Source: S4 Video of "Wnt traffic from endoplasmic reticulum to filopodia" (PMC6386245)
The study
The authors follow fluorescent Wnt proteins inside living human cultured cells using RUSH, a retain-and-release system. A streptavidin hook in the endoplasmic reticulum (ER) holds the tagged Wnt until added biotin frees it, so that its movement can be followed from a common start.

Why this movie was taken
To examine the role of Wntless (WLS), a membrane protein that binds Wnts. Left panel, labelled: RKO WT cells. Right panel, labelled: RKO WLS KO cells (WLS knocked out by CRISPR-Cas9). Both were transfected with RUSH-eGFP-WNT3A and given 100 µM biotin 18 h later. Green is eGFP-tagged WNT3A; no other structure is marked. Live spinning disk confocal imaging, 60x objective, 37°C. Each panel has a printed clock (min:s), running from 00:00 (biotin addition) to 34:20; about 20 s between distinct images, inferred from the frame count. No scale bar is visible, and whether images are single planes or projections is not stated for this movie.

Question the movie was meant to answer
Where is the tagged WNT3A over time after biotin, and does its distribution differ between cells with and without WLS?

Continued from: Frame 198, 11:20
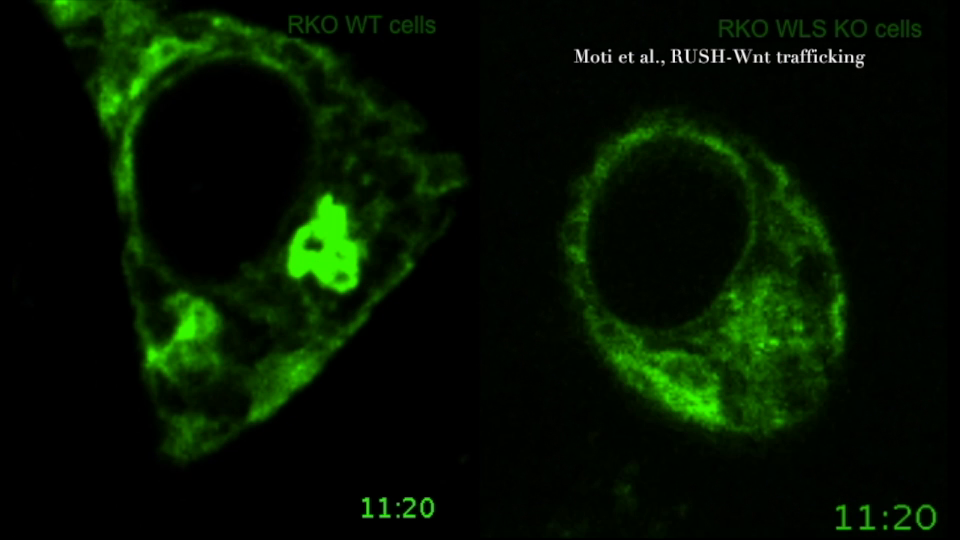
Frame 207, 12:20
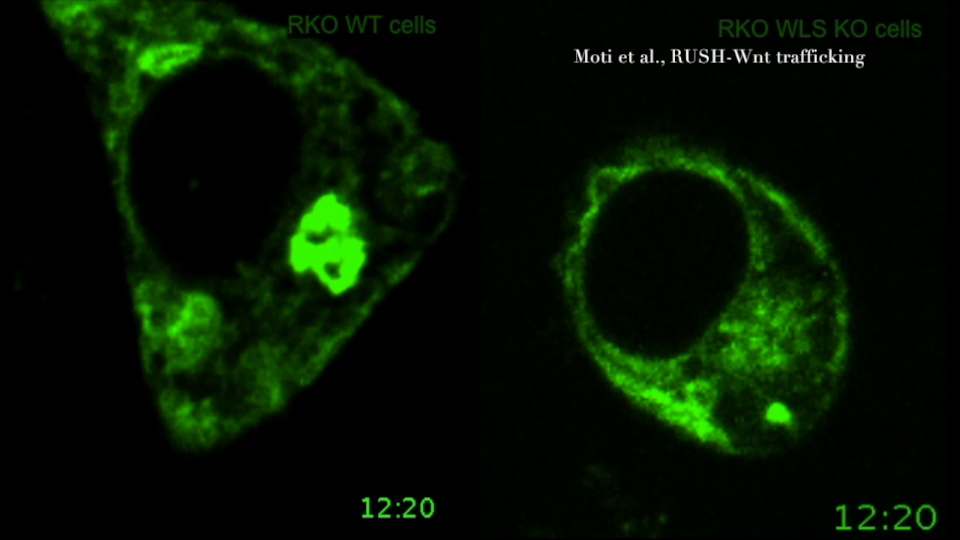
WNT3A still sits in the WT cell's probable Golgi while some of the ER feeding it looks less loaded. The looped ribbon beside the nucleus keeps its place and open gaps, and at near-saturated brightness any further gain is hidden. The sheet-like ER patch along the opposite edge fades between 11:40 and 12:20, and the dense mass near the other edge softens, which fits draining, although ER movement or focus could contribute. A bright, flattened ER loop sharpens beside the nucleus, so emptying is uneven. No surface delivery is evident.

In the WLS knockout, WNT3A remains in the envelope, layered ER and grainy patch. A compact body appears near the cell's far end at 11:40, is larger and brighter by 12:00, and stays compact at 12:20. The nuclear profile also shifts and grows, so it probably entered the focal plane. Like the earlier recurring body, it is a single rounded mass away from the nucleus, more like packed ER or an aggregate than a Golgi ribbon, though without a marker its identity is open.

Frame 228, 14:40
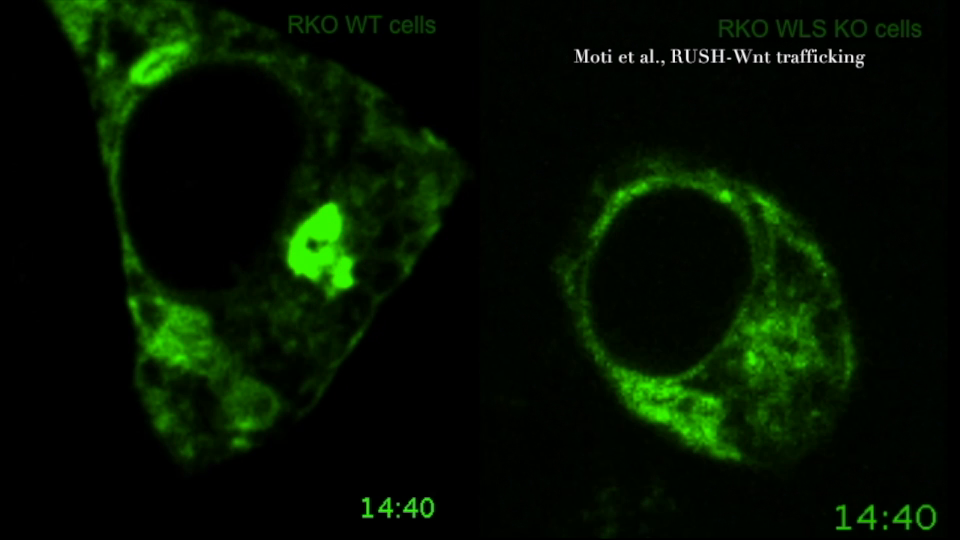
WNT3A remains concentrated in the WT cell's probable Golgi, which appears to be rearranging more than filling. The ribbon stays beside the nucleus, but its looped lobes draw into a smaller mass with a short tail. Cargo leaving could shrink it, but so could a turning ribbon or a different focal level, and saturation hides any change in load. Small bright spots appear near the lower edge around 13:00–13:20 and elsewhere in the periphery later. They could be carriers, but none can be tracked. The cell's lower edge thins into a strand with open loops attached, which fits cortical ER better than WNT3A at the surface. Dense ER patches and the flattened loop by the nucleus are still loaded, so draining is incomplete.

In the WLS knockout, the compact body dims abruptly by 12:40 and is gone by 13:20, again unlike a filling Golgi. The grainy patch beside the nucleus takes on a meshwork with dark pockets, no brighter than the layered ER, so it is probably ER. More than two minutes on, WNT3A still forms no ribbon there.

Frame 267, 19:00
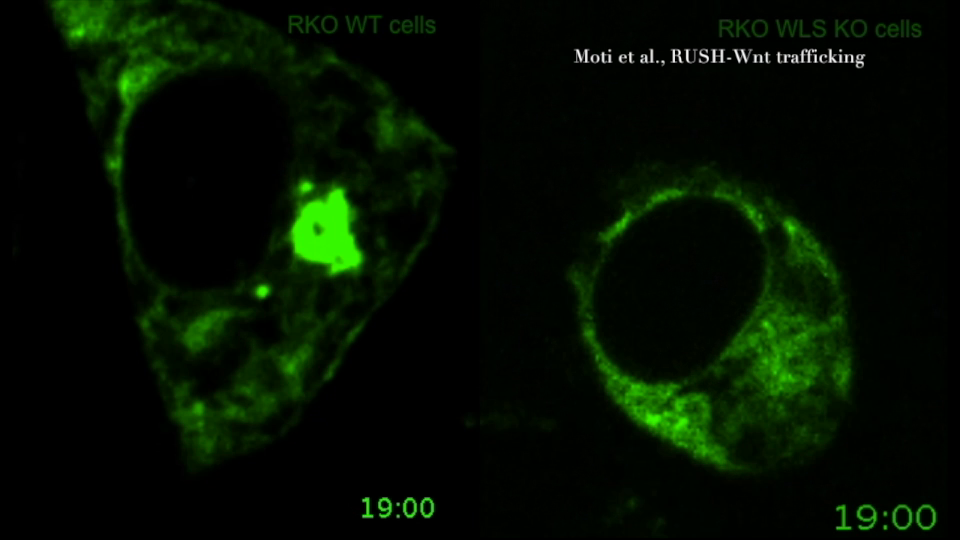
WNT3A now appears in discrete bright spots in the WT cell, probably carriers, while its ER continues to drain. Compact, round spots, much brighter than the nearby reticulum, lie near the ribbon and out at the cell edge. One at the edge shows at 16:40, 17:00 and 17:20, is missing at 17:40 and 18:00, is back close by at 18:20, dimmer at 18:40 and gone by 19:00, when another lies below the nucleus. This coming and going fits one object moving in and out of focus beneath the membrane, or successive carriers using the same site. Neither shows fusion, and the edge has no lasting gain. Pre-Golgi carriers or endosomes remain possible.

The dense ER mass shrinks to a faint remnant. The WT cell's ER has lost nearly half its signal since 01:00, against just over a quarter in the knockout, so draining goes beyond the fading both cells share. The ribbon regains a broad, compact form, so its smaller size at 14:40 was probably reshaping or focus rather than net cargo loss.

In the WLS knockout, WNT3A stays in the envelope, layered ER and grainy patch, with neither a ribbon nor comparable bright carriers. At 19 minutes, slow release from the hook is a less likely explanation.

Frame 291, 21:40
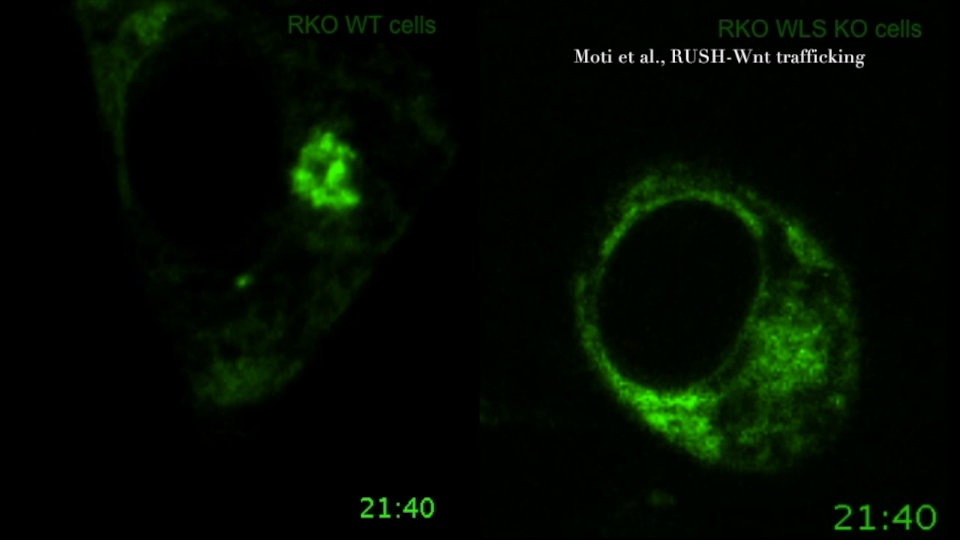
WNT3A remains concentrated in the WT cell's probable Golgi, and its sudden dimming by 21:40 probably does not reflect secretion. Between 21:00 and 21:40 the ribbon, reticulum and nuclear envelope all fade together as the whole cell shifts, so refocusing or a changed imaging setting fits better than cargo leaving one compartment. No longer saturated, the ribbon resolves into bright lobes around gaps, as expected of linked Golgi stacks, and still far outshines the ER.

A bright WNT3A spot lies below the nucleus in every image. If it is one object, it moves away from the ribbon at 19:20, is closer again at 20:40, then farther off. This wandering weakens my reading of such spots as outbound carriers; an endosome or Golgi fragment is also possible.

In the WLS knockout, WNT3A still marks the envelope and layered ER. The grainy patch is somewhat denser but no brighter than that ER, so there is still no Golgi-like ribbon.

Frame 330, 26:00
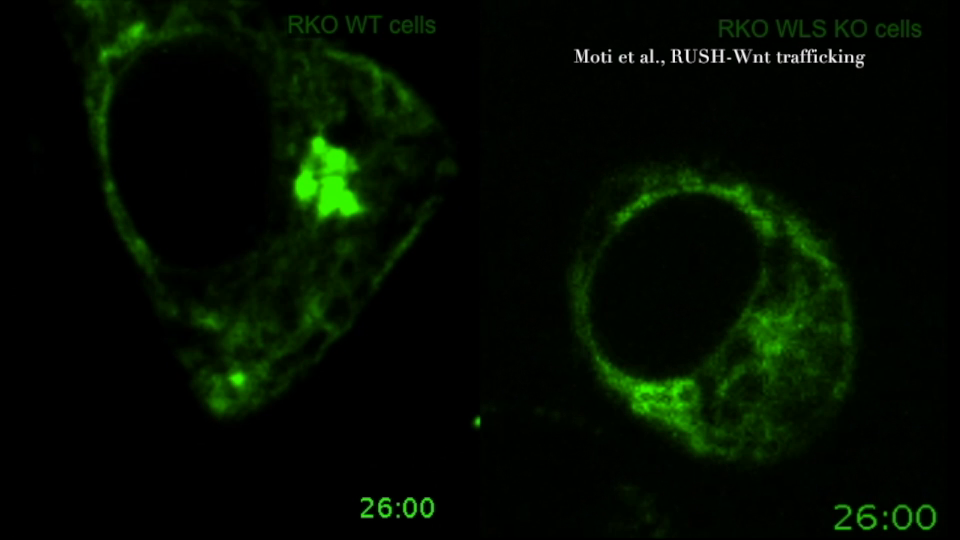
WNT3A stays concentrated in the WT cell's probable Golgi, which rearranges into separate lobes without an evident loss of cargo. Ribbon and ER both regain their brightness by 22:20, confirming that the dimming at 21:40 was not secretion. The ribbon then passes from a closed ring to lobes with widening gaps by 25:00–26:00, probably Golgi stacks shifting or turning. Its total signal falls about as much as the knockout's ER since 21:00, so fading alone could explain it, though saturation could hide modest export.

The spot below the nucleus drifts slowly away from the ribbon until 24:00, nearly vanishing at 23:20 on the way, and is gone by 24:20. A faint spot near the cell's lower tip at 25:00 is followed by a bright one there at 26:00. These could be one carrier heading outward, but the gap prevents linking them, and an endosome remains possible. The thin line along the edge is discontinuous and joins the reticulum, so it still looks like cortical ER.

In the WLS knockout, WNT3A stays in the envelope and layered ER. The grainy patch loosens slightly into dimmer strands and forms no ribbon. This fits ER, but the change is too small to settle what the patch is.

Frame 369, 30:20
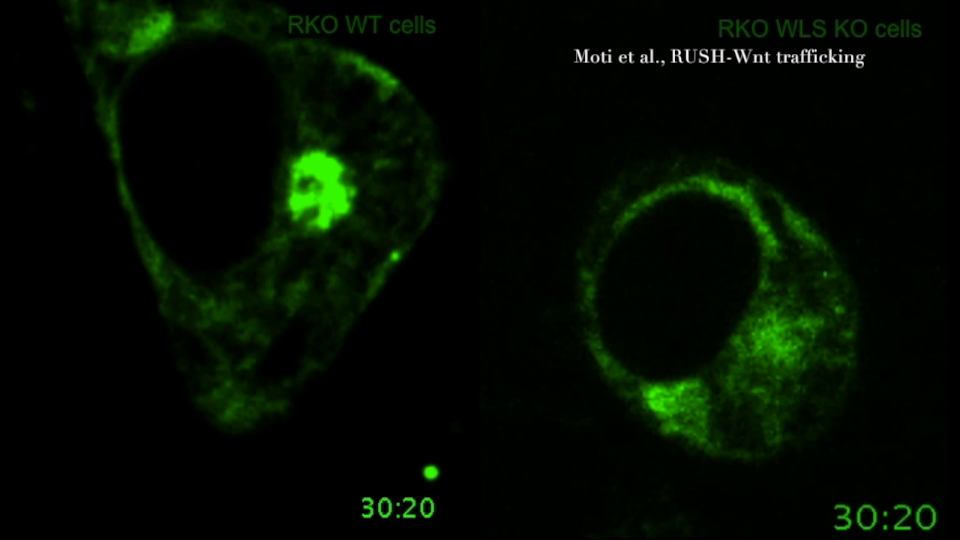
The WT cell still holds most of its visible WNT3A in the probable Golgi, while a few bright spots suggest continuing traffic around it. The Golgi lobes draw together from 27:20 into a compact, looped mass with small gaps, so their earlier spreading was reversible reshaping rather than breakup. The spot at the lower tip shifts toward the side and is gone by 27:20. Another shows below the nucleus from 28:40 to 30:00, moving little, and is out of sight at 30:20.

A third spot stays at nearly the same place on the cell edge from 28:00 and is sharpest at 30:20. This fits a carrier docked beneath the membrane, but an endosome is possible and no fusion is visible. The bright particle outside came into view away from the cell, so it is not evidence of secretion.

In the WLS knockout, WNT3A stays in the envelope and layered ER, which folds into a denser patch. The grainy patch regathers beside the nucleus until it nearly matches that ER in brightness, but it remains diffuse, with no ribbon. A weak Golgi contribution cannot be excluded without a marker. The few faint specks near the edge are too dim to establish export.

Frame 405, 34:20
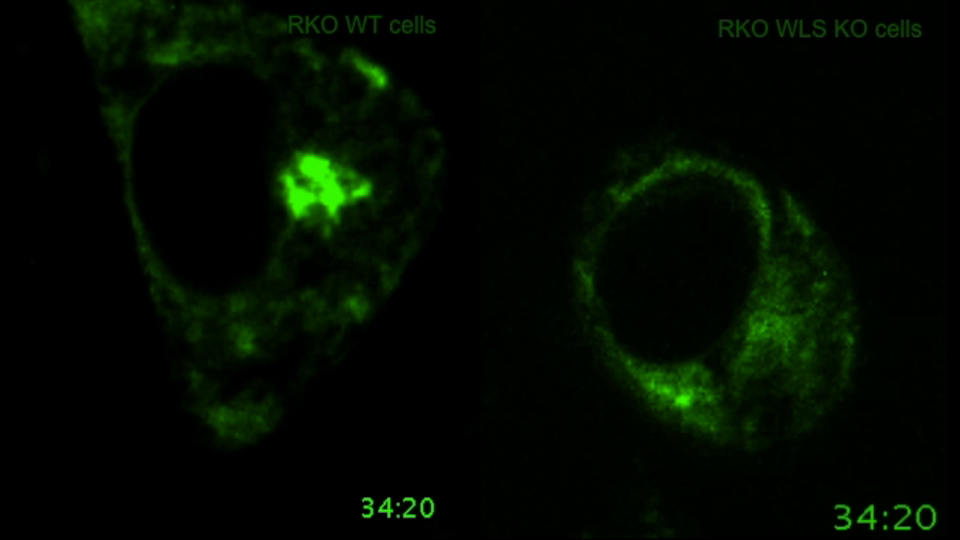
WNT3A ends the movie concentrated in the WT cell's probable Golgi but still in the ER of the WLS knockout. The WT ribbon loosens into lobes around 32:40–33:00, with small spots nearby, then regathers with an arm toward the periphery. Spots in the lower cytoplasm come and go, but the one on the cell edge stays within a small area until 34:00, some six minutes in all, and is missing only at 34:20. Such a long stay fits a docked carrier or an endosome better than rapid delivery, and no fusion or lasting surface gain is visible. Some reticulum remains loaded, so draining is incomplete.

In the knockout, a compact bright body appears near the edge by 31:00, shifts toward the cell's far end, and is gone by 33:40. Another sits against the layered ER from 32:20, and a third lies beyond the envelope at 33:40 and 34:00. Bright spots therefore do not separate the two cells: these could be aggregates, ER-derived bodies or rare carriers. Envelope and ER dim together by 34:20, so focus or bleaching is likelier than export.

The lasting difference is the missing ribbon, which fits a need for WLS in ER exit. Establishing it would take more cells, a Golgi marker and restoring WLS to the knockout.

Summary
Streptavidin holds newly made WNT3A in the ER until biotin frees it. From other work, Porcupine adds a lipid to WNT3A, and WLS shields that lipid and carries the Wnt toward the surface (PMC10112924, PMC8316347). At 00:00, WNT3A fills the ER of both cells. For about four minutes the ER reshapes without convincing export. In the WT cell, segments beside the nucleus join into a ribbon around 04:40, probably the Golgi. It sharpens by 07:00, when nearly half of it already saturates the display, and a dense ER mass shrinks by 19:00. By then the WT reticulum has lost about 48% of its 01:00 signal, against 28% in the knockout, so it is draining as well as bleaching. The ribbon then changes shape repeatedly but stays loaded to 34:20. Bright spots, probably including carriers, occur in the cytoplasm and at the cell edge. One at the edge stays for about six minutes, and none is seen to fuse. In the WLS knockout, WNT3A stays in the nuclear envelope and layered ER throughout, slowly dimming. Compact bodies appear transiently, but no ribbon forms. WNT3A in this cell therefore probably cannot leave the ER efficiently without WLS.

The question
The movie answers partly. The distribution clearly differs between these two cells: both start with WNT3A in the ER (00:00, 02:40), then the WT cell concentrates it in a ribbon beside the nucleus (07:00, 14:40, 34:20), while the knockout keeps it in the envelope and reticulum. This supports a need for WLS in ER-to-Golgi transport. The WT focal level moves, but the ribbon is absent at 00:00 and present at 05:40, when the nuclear profile is equally wide, so focus alone does not create it. Without a Golgi marker, the ribbon's identity rests on its shape, position and filling. Surface delivery or secretion is not shown in either cell. One cell per genotype cannot exclude cell variation, weak hook release or a general secretory defect in the knockout. A companion movie from the same study (S5) makes these less likely: two knockout cells without WLS keep WNT3A in a reticular pattern for most of an hour, while one given WLS forms a similar mass beside the nucleus from about 04:20–05:00. More cells, a Golgi marker and an unrelated RUSH cargo are still needed.

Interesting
First, WT ER empties unevenly: a dense mass near the edge and a flattened loop beside the nucleus remain loaded at 14:40, long after the ribbon forms. Overexpressed WNT3A may be trapped in stacked ER or exceed the available WLS. The unevenness is fairly sure, the cause is not. Extra WLS, lower expression and correlative electron microscopy would test this.

Second, the WT ribbon is still bright at 34:20, with no lasting gain at the cell edge. Its visible signal falls by about 45% after 11:20, close to the fading of the knockout's ER (about 40% since 10:00), so net export cannot be told from bleaching. Golgi exit may be slow, or surface WNT3A may be released or internalised quickly. Confidence is low, because saturation and continuing ER supply hide export. Unsaturated whole-cell imaging with a Golgi marker, surface labelling and medium assays would help.

Third, compact WNT3A bodies recur in the knockout, for example near 12:00 and 31:00. They could be aggregates, ER-derived bodies bound for degradation or rare carriers. Their presence is sure, their identity is not. Three-dimensional imaging with ER-phagy, lysosome and COPII markers would separate these.

